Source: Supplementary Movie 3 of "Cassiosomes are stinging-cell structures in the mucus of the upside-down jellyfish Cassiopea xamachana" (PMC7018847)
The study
The authors collect mucus released by lab-reared medusae, describe what it contains, including microscopic cell masses they call cassiosomes, and test how its components affect small prey, in relation to the "stinging water" reported by snorkelers.

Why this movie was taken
It is one of a set of petri-dish assays in which brine shrimp larvae (Artemia nauplii, one day old) are introduced into isolated cassiosomes, mucus alone, or filtered artificial seawater. Here the dish holds concentrated mucus from which cassiosomes were removed by hand. It is a single view of unlabelled live material, on a dark background, with no fluorescent marker. The mucus may also carry free nematocysts (stinging capsules) and tank debris such as hair algae, diatoms, sponge spicules and other small organisms; the paper does not identify individual particles in this view. No clock or scale bar is visible in the frames supplied; frame interval and playback speed are not stated.

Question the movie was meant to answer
How do brine shrimp nauplii behave when placed in jellyfish mucus lacking cassiosomes, and does their movement or condition change?

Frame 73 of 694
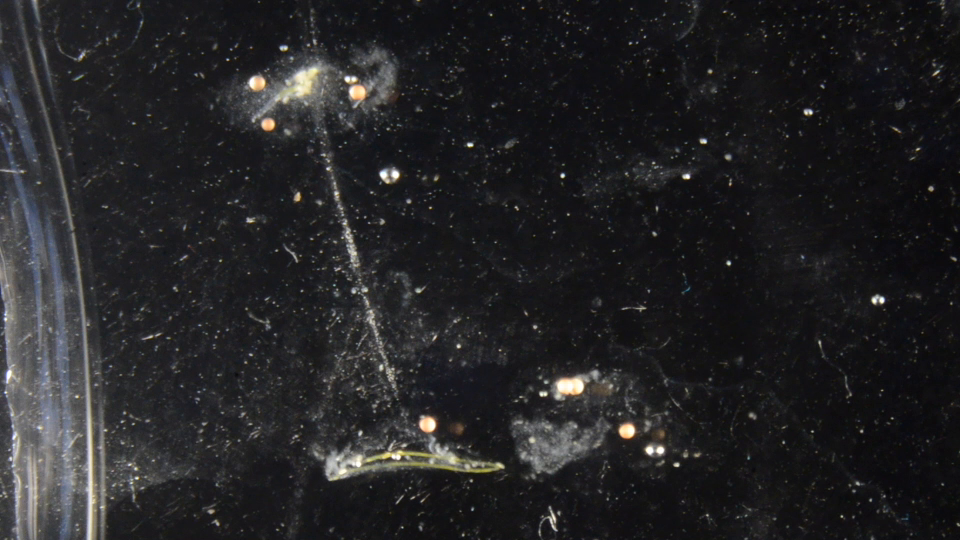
The dish holds mucus shed by Cassiopea medusae, a hydrated mesh of secreted glycoproteins that binds suspended material. In the living animal, mucus is released into the surrounding water, and the study finds that it normally carries cassiosomes, motile masses of stinging cells that can kill small prey. Here those masses were picked out, so the assay asks what the remaining mucus does to Artemia nauplii. These larvae swim by beating their large second antennae, so a viscous or sticky gel could slow or snag them mechanically, while any free nematocysts or dissolved toxins might injure them. Slowing alone would not separate these effects.

The mucus is at present an uneven, particle-laden material rather than a uniform fluid. Cloudy clumps gather around larger debris, including a pigmented sliver that may be an algal fragment. Fine grains also line up along a long, straight strand; this could be a drawn-out mucus thread or grains caught in a scratch on the dish floor, and a single still view cannot tell which. Smooth, pigmented spheres lie in or near several clumps; they could be unhatched Artemia cysts, but the frame cannot confirm this. Paler spheres with paired glints are probably bubbles. No swimming nauplius is recognisable in the frame, and free nematocysts cannot be identified at this magnification, so this serves as a view of the medium before any visible prey response.

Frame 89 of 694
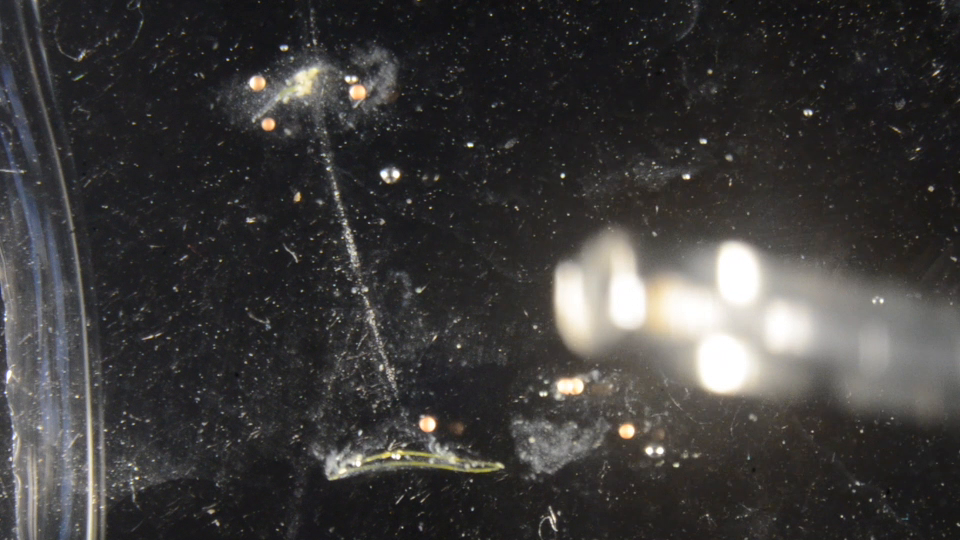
The mucus stays at rest while a pipette-like tool, far out of focus, moves in above the dish, most likely to deliver the nauplii. Their absence so far therefore probably means the prey have not been added, not that the mucus has stopped them. No release is visible yet.

The grain-lined strand, the cloudy clumps and the spheres embedded in them all keep their places. The tool has therefore not visibly stirred the medium, and nothing large here swims by itself. Stillness alone cannot show whether the gel is holding these particles or they have simply settled on the dish floor. The spheres' immobility fits unhatched cysts but does not prove it. If they are cysts, they were there before this delivery, perhaps left from an earlier addition or from food given to the medusae.

This gives a motionless baseline, but the first movement after dispensing may be fluid flow; antennal beating would be the better sign of active larvae.

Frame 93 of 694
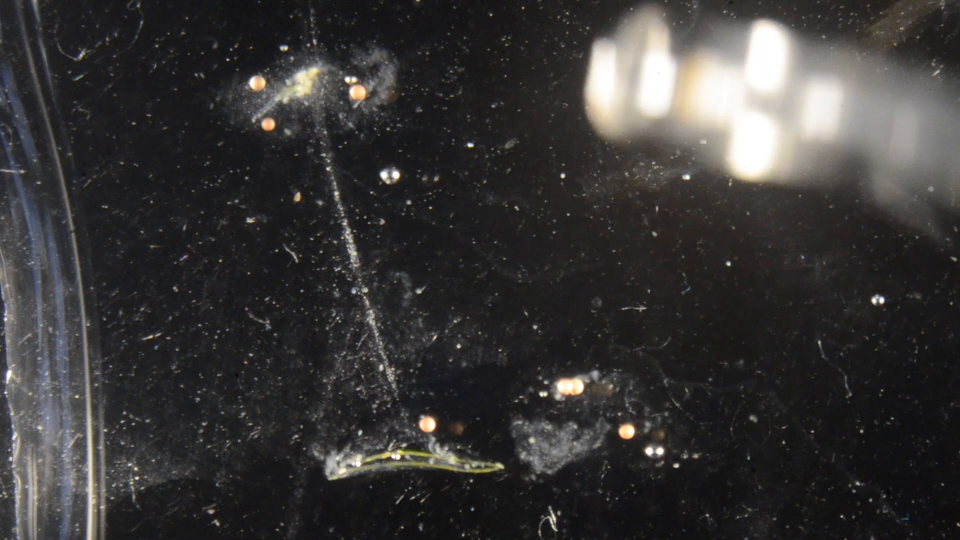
The mucus has still not responded, and no prey are visible in it. The pipette-like tool shifts across the dish, still far out of focus and so probably above the liquid, while the grain-lined strand, the cloudy clumps and the embedded spheres keep their places. Even the fine grains and fibres it uncovers lie still once exposed, with no spreading current and no larva left among them. That argues against a release at the spot the tool has just left, although delivery elsewhere, outside the view, remains possible.

The tool is therefore more likely being positioned than already dispensing. Because a moving tool leaves even the loose particles undisturbed, it has probably not touched the mucus, so their stillness says nothing yet about how stiff or sticky the gel is. The effect of the mucus on nauplii remains untested here.

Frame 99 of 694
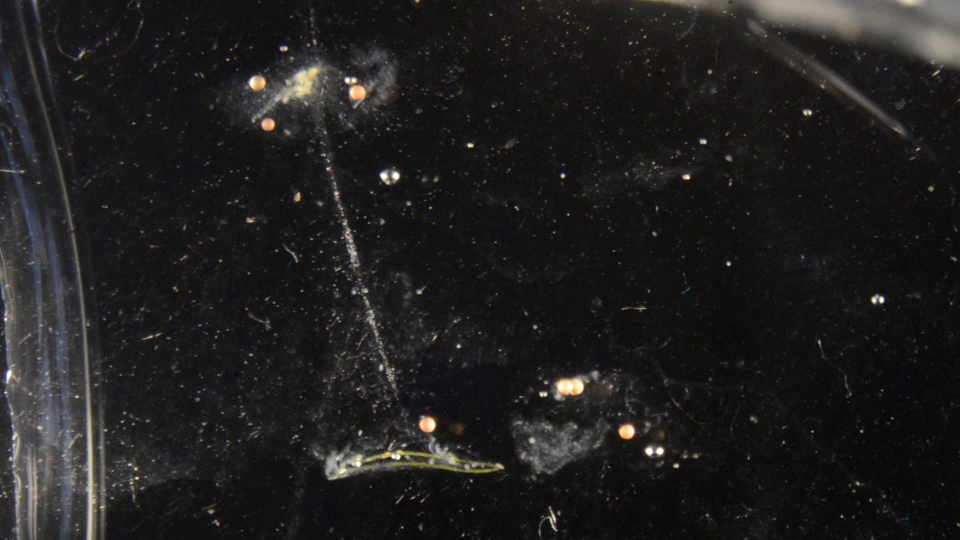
The mucus still shows no mechanical response, and no Artemia nauplius is recognisable in it. As the blurred tool withdraws toward the edge of the view, the area it had covered proves to hold only scattered grains, small bubble-like bodies and a faint cloudy patch. These keep their places from one moment to the next, as do the grain-lined strand and the spheres in the distant clumps, so there is no sign of a delivery current or of antennal swimming here.

A slender, sharper streak now lies beside the tool. It could be the tool's narrow tip nearer the plane of focus or its reflection in the liquid surface, so contact with the liquid is possible but unproven. If the tip has entered, the nearby particles' stillness would mean that it disturbed the medium little, or that they are held in gel or resting on the floor. The prey assay has not visibly begun.

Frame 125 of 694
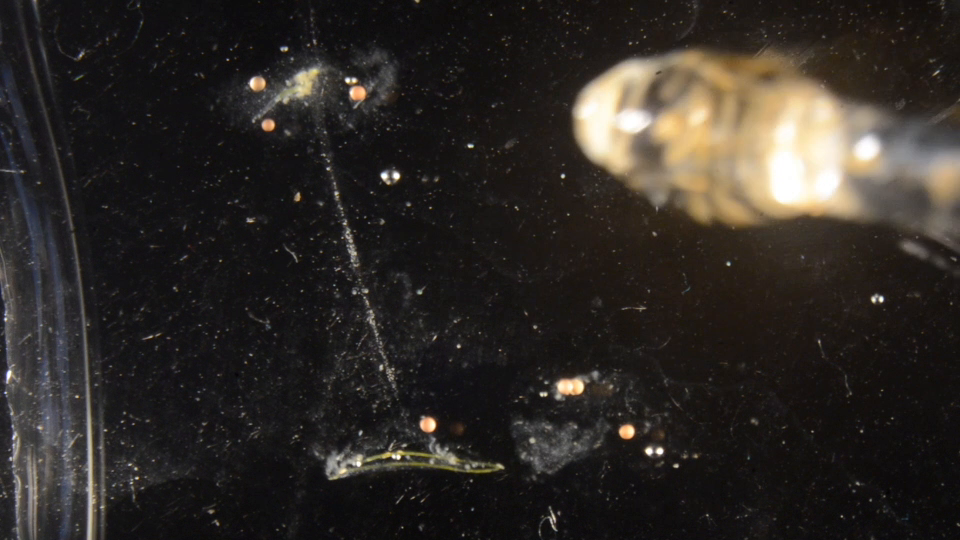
The nauplii are probably about to enter the mucus: the tool returns with pigmented material near its end, and that end swells into a rounded bulge wider than the shaft. This looks like a hanging drop of dense larval suspension being squeezed out. Young Artemia nauplii carry yolk and carotenoids, which could account for the pigment, but no individual body or antennal beat can be resolved through the blur, and refraction in the drop adds to the patterning.

The mucus has not yet received the drop, or at least does not respond: the grain-lined strand, the clumps, the spheres and the loose particles beside the bulge keep their places, with no spreading current. The slender streak travels with the tool while the true end is now plainly separate, so it was more likely a reflection than a tip entering the liquid. How the mucus affects the prey is still untested.

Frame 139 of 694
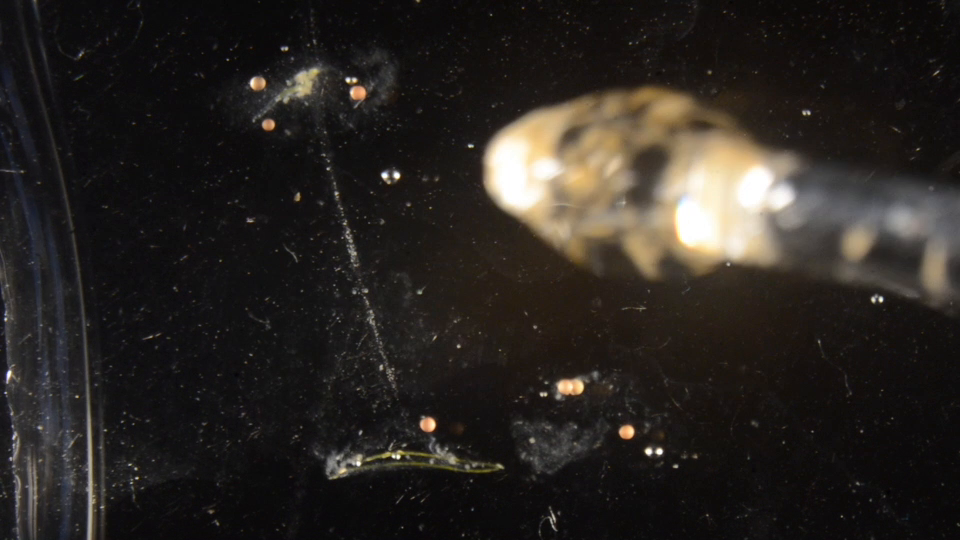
The prey are most likely still in their own seawater, held in a drop at the pipette tip, and have not yet met the mucus. The drop's pigmented contents now separate into many small, elongated bodies with clear gaps between them, and similar patches sit inside the shaft behind. This strengthens the reading of a crowded suspension of nauplii.

The bodies rearrange repeatedly while the drop keeps roughly the same outline, as larvae beating their antennae in a confined volume would do. Liquid circulating in the drop, or changing refraction as the tool advances, could also shuffle the pattern, and no single larva can be followed through the blur. If the motion is swimming, the larvae were active before exposure, a useful baseline for judging any later slowing.

The mucus remains undisturbed: the grain-lined strand, clumps and spheres hold their places, and no larva has appeared among them.

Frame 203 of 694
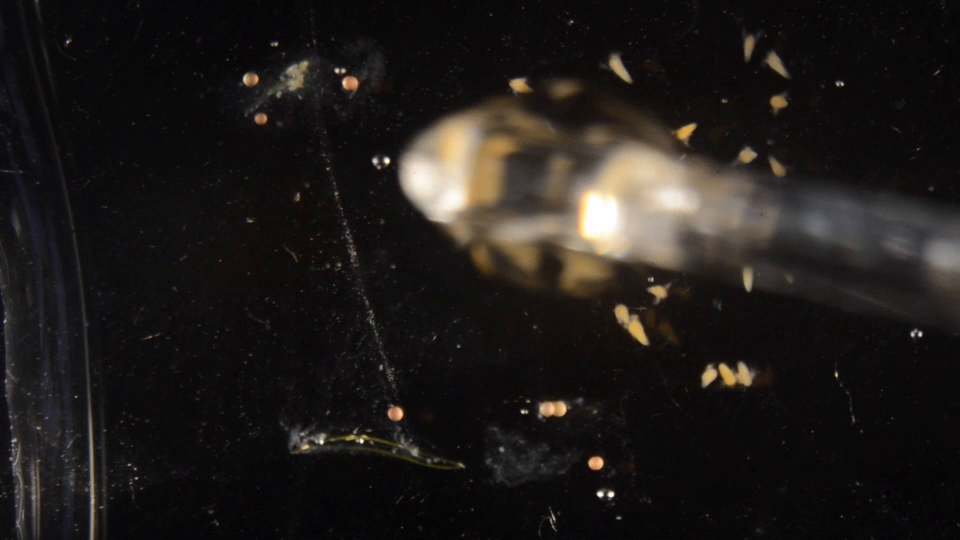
The prey have now entered the dish, so exposure to the mucus begins. The hanging drop first touches the dish liquid about two-thirds of the way through the interval, and sharply focused, tapered bodies appear around the pipette almost at once, some with paired projections near the broader end, as expected for the second antennae of Artemia nauplii. Many pigmented bodies remain in the blurred drop, so delivery is incomplete. The larvae change position and orientation, but swimming cannot yet be separated from transport, and whether they are in mucus or still in their carrier seawater is unclear.

The medium responds for the first time. Clumps and bubbles jump away from the delivery site, up to a body length or more, fitting an outward current from added liquid. Over roughly the next 20 frames the nearer clumps then creep much of the way back; one sphere recovers about three-quarters of its shift. A stretched elastic gel would recoil in this way, although a settling surface or return current could also contribute. Each clump largely keeps its spheres and debris together, and one visibly turns as a unit, so mucus probably binds them. The strand and the finest debris stay exactly put, so they probably lie on or in the dish floor, and a scratch is the likelier reading of the strand.

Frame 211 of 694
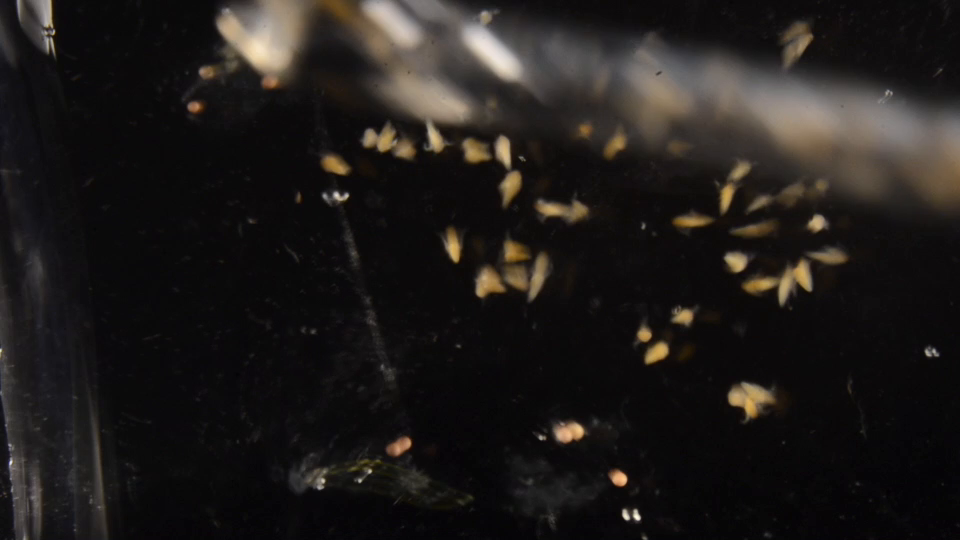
The nauplii delivered earlier are probably swimming under their own power: before the next release, neighbours in a pair and in a trio turn and rearrange while the nearby spheres and mucus clumps stay almost still. Carrier flow alone would hardly turn adjacent bodies independently, so antennal beating is the better explanation, though individual strokes are not resolved.

The hanging drop then joins the dish liquid abruptly, probably once its surface touches and coalesces. Its rounded flanks collapse and dozens of larvae appear in loose groups, many with antennae visible. Streaked bodies at that moment fit rapid transport by the inflow. The grouping probably reflects delivery in one dense pulse and does not show that mucus has bound them.

Spheres now look doubled and the strand faint, because a rippling surface bends the light, so the clumps' apparent displacement is not reliable evidence of mucus moving. The added seawater may also dilute the mucus locally, and no slowing or injury is evident yet.

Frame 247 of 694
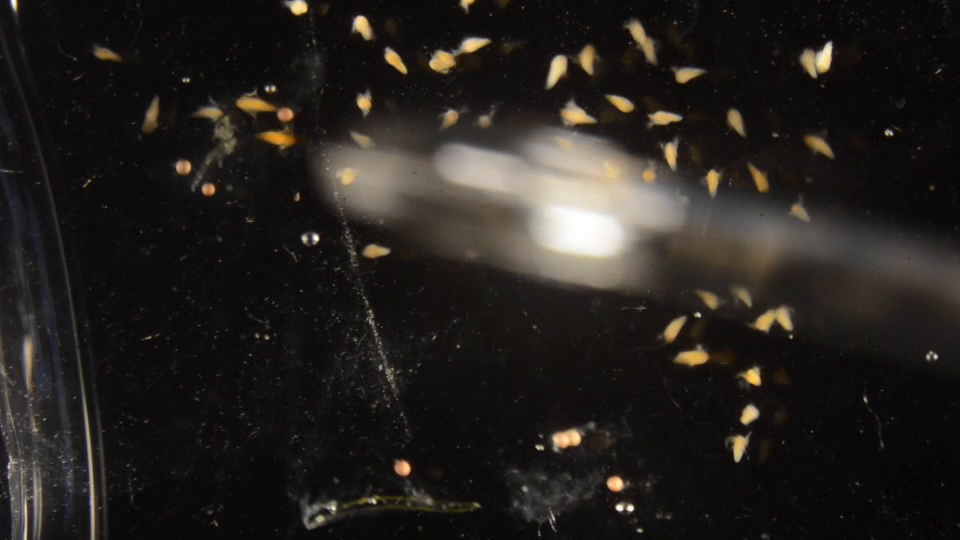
The nauplii are now loosely dispersed and still active: neighbours point in different directions and keep reorienting, and many hold their antennae out. Before the next inflow, they turn and rearrange while the nearby spheres stay almost still, strengthening the case for swimming. The larvae farther from the pipette travel little, however, so turning dominates over net movement. Mucus drag could cause this, but so could ordinary short, irregular swimming.

A third drop then merges, adding larvae around the debris-rich clump near the dish wall. That clump and its spheres are pushed aside and remain displaced after the surface clears, which restores the case for real flow that I doubted earlier. Two spheres at opposite ends of the clump spread to nearly twice their former separation, then draw back to about a third more than it, as an elastic mucus gel might after stretching, although surface distortion early on and lingering currents could also contribute. The pipette now looks largely emptied, and no nauplius appears clearly immobilised or injured.

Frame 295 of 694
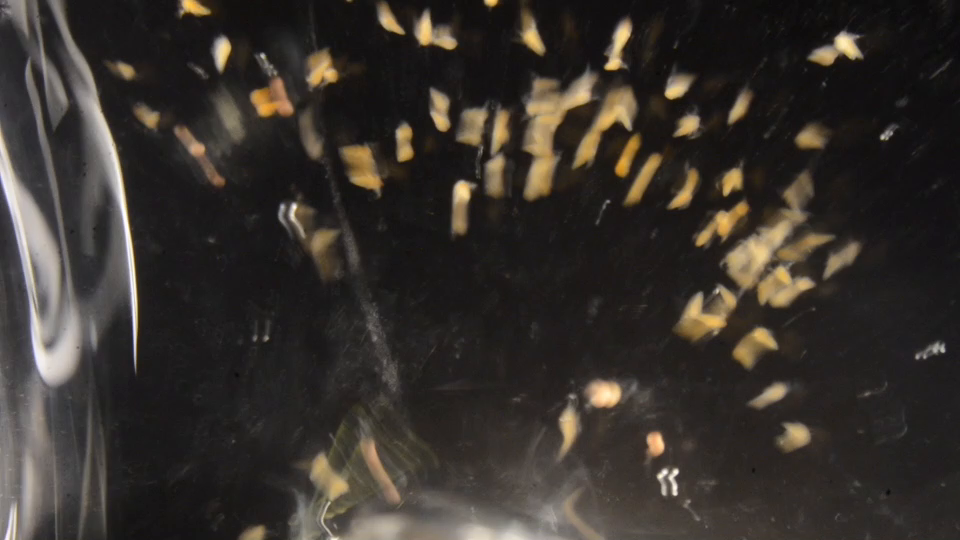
The nauplii stay active through a quiet spell between deliveries, giving the clearest view yet of swimming in this medium. With the pipette withdrawn and the spheres and clumps almost still, neighbouring larvae keep turning, pairing and separating, with antennae extended. Their net travel is short, and the cohort keeps its broad arc without spreading much into the empty liquid beside it. Mucus drag could limit them, but frequent turning alone could do the same. One deeply pigmented larva remains beside a sphere at the debris-rich clump while changing posture; it may be snagged, though adhesion is unproven.

The pipette then returns with another loaded drop, so delivery was not over as I had suggested. The drop merges abruptly, and larvae, spheres and the algal-like sliver streak, many outward from the entry site. This is mainly carrier flow and surface distortion, not an escape response. No paralysis or injury is evident.

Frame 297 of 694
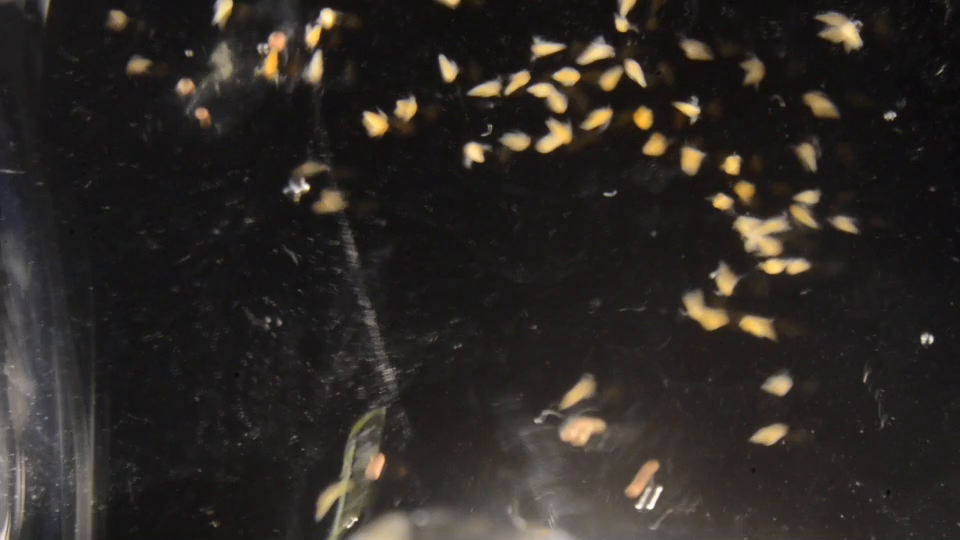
The liquid surface relaxes almost at once, but the delivery current has not fully died away. The bright folds of the merging drop vanish, and many larvae return from streaks to tapered bodies with antennae out, so their earlier elongated forms came from motion and surface refraction, not injury. Spheres and larvae on one side of the field have shifted one way and those near the algal-like sliver the other, while the grain-lined strand stays in place, which favours real flow spreading outward. One sphere and a neighbouring bubble still streak in parallel, as carried particles would.

The larval cohort keeps its broad arc through this pulse, and few, if any, new larvae have settled into the central gap. Hazy mucus still accompanies some spheres, probably as a cohesive clump moving with them. Over so short an interval, swimming cannot be separated from drift, and no mucus-induced slowing or paralysis can be judged.

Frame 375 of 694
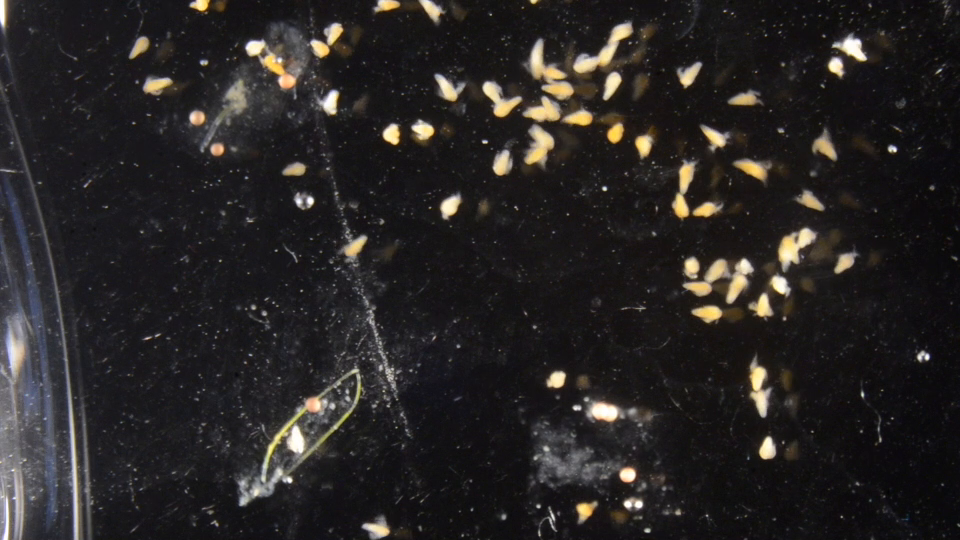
Once the delivery current dies down, the nauplii remain active but hardly spread, so mechanical restraint by the mucus becomes more plausible. Most carried shift happens early; the spheres and hazy clumps then nearly stop, while larvae keep turning, with antennae out and neighbours pointing different ways. Several change heading repeatedly within about a body length, and the central gap stays open. Typical net travel late in this interval is about 0.3 body length in ten frames, whereas in the study's separate seawater dish nauplii cover about one body length in the same number of frames. Tethering by sticky strands or viscous drag could explain turning without progress. The two dishes were filmed separately and no clock is given, so confinement remains an inference.

The algal-like sliver, now clearly a thin outline with pale material at one end, swings slowly, carrying a sphere and a larva with it. Mucus probably links them, and lingering flow or the larva's own beating could drive the rotation. That larva changes posture but stays there, a good candidate for snagging. The continued movement argues against rapid, widespread paralysis, though not against slower injury.

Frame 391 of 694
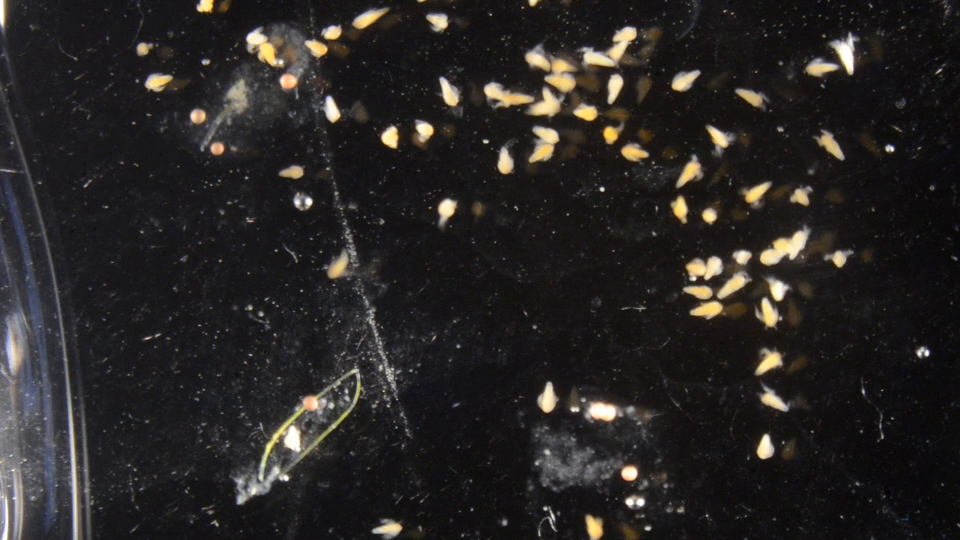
The nauplii are beating and turning but getting almost nowhere, and carrier flow can no longer be the main reason they move. The spheres and hazy clumps are now practically still, yet larvae pivot and tilt: one beside the lower clump goes from a rounded, end-on view to a full tapered profile, and others swing their heading back and forth. Most stay within about a body length of their starting place and keep the same neighbours, so the arc and its central gap persist. A larva beside the strand drifts only about a body length.

Repeated pivoting about a near-fixed place is what antennal strokes would produce if mucus strands held or dragged on the body. The study's seawater dish supports this restraint reading: shortly after delivery there, about half the larvae tracked move more than a body length in ten frames, against only a few percent here. No strand is visible on any larva, so how they are held stays open. The sliver has stopped swinging while its larva keeps changing posture, so residual flow more likely drove that rotation than the larva's beating. No paralysis is evident.

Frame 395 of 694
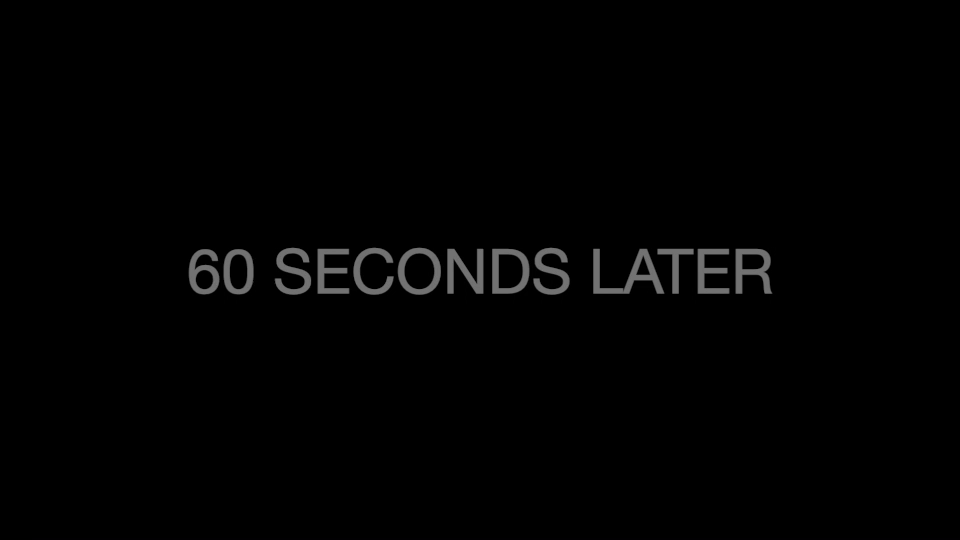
The nauplii go unobserved here: the recording cuts to a title reading "60 seconds later", so nothing can be said about what they or the mucus did in that time. When last seen they were still pivoting with antennae out, in the same broad arc, with no visible paralysis.

The title supplies the movie's first time reference, presumably counted from the end of the previous clip. A further minute in the mucus is a useful test. Delivery currents should have largely died away, and unrestrained nauplii, which in the study's seawater dish cover about a body length every ten frames, would have ample time to disperse and fill the central gap. If the arc persists with larvae still beating, restraint by the gel becomes more likely; if beating has stopped, toxins, free nematocysts or exhaustion would need considering. Individual larvae cannot be followed across the cut, so only the cohort's distribution and activity can be compared.

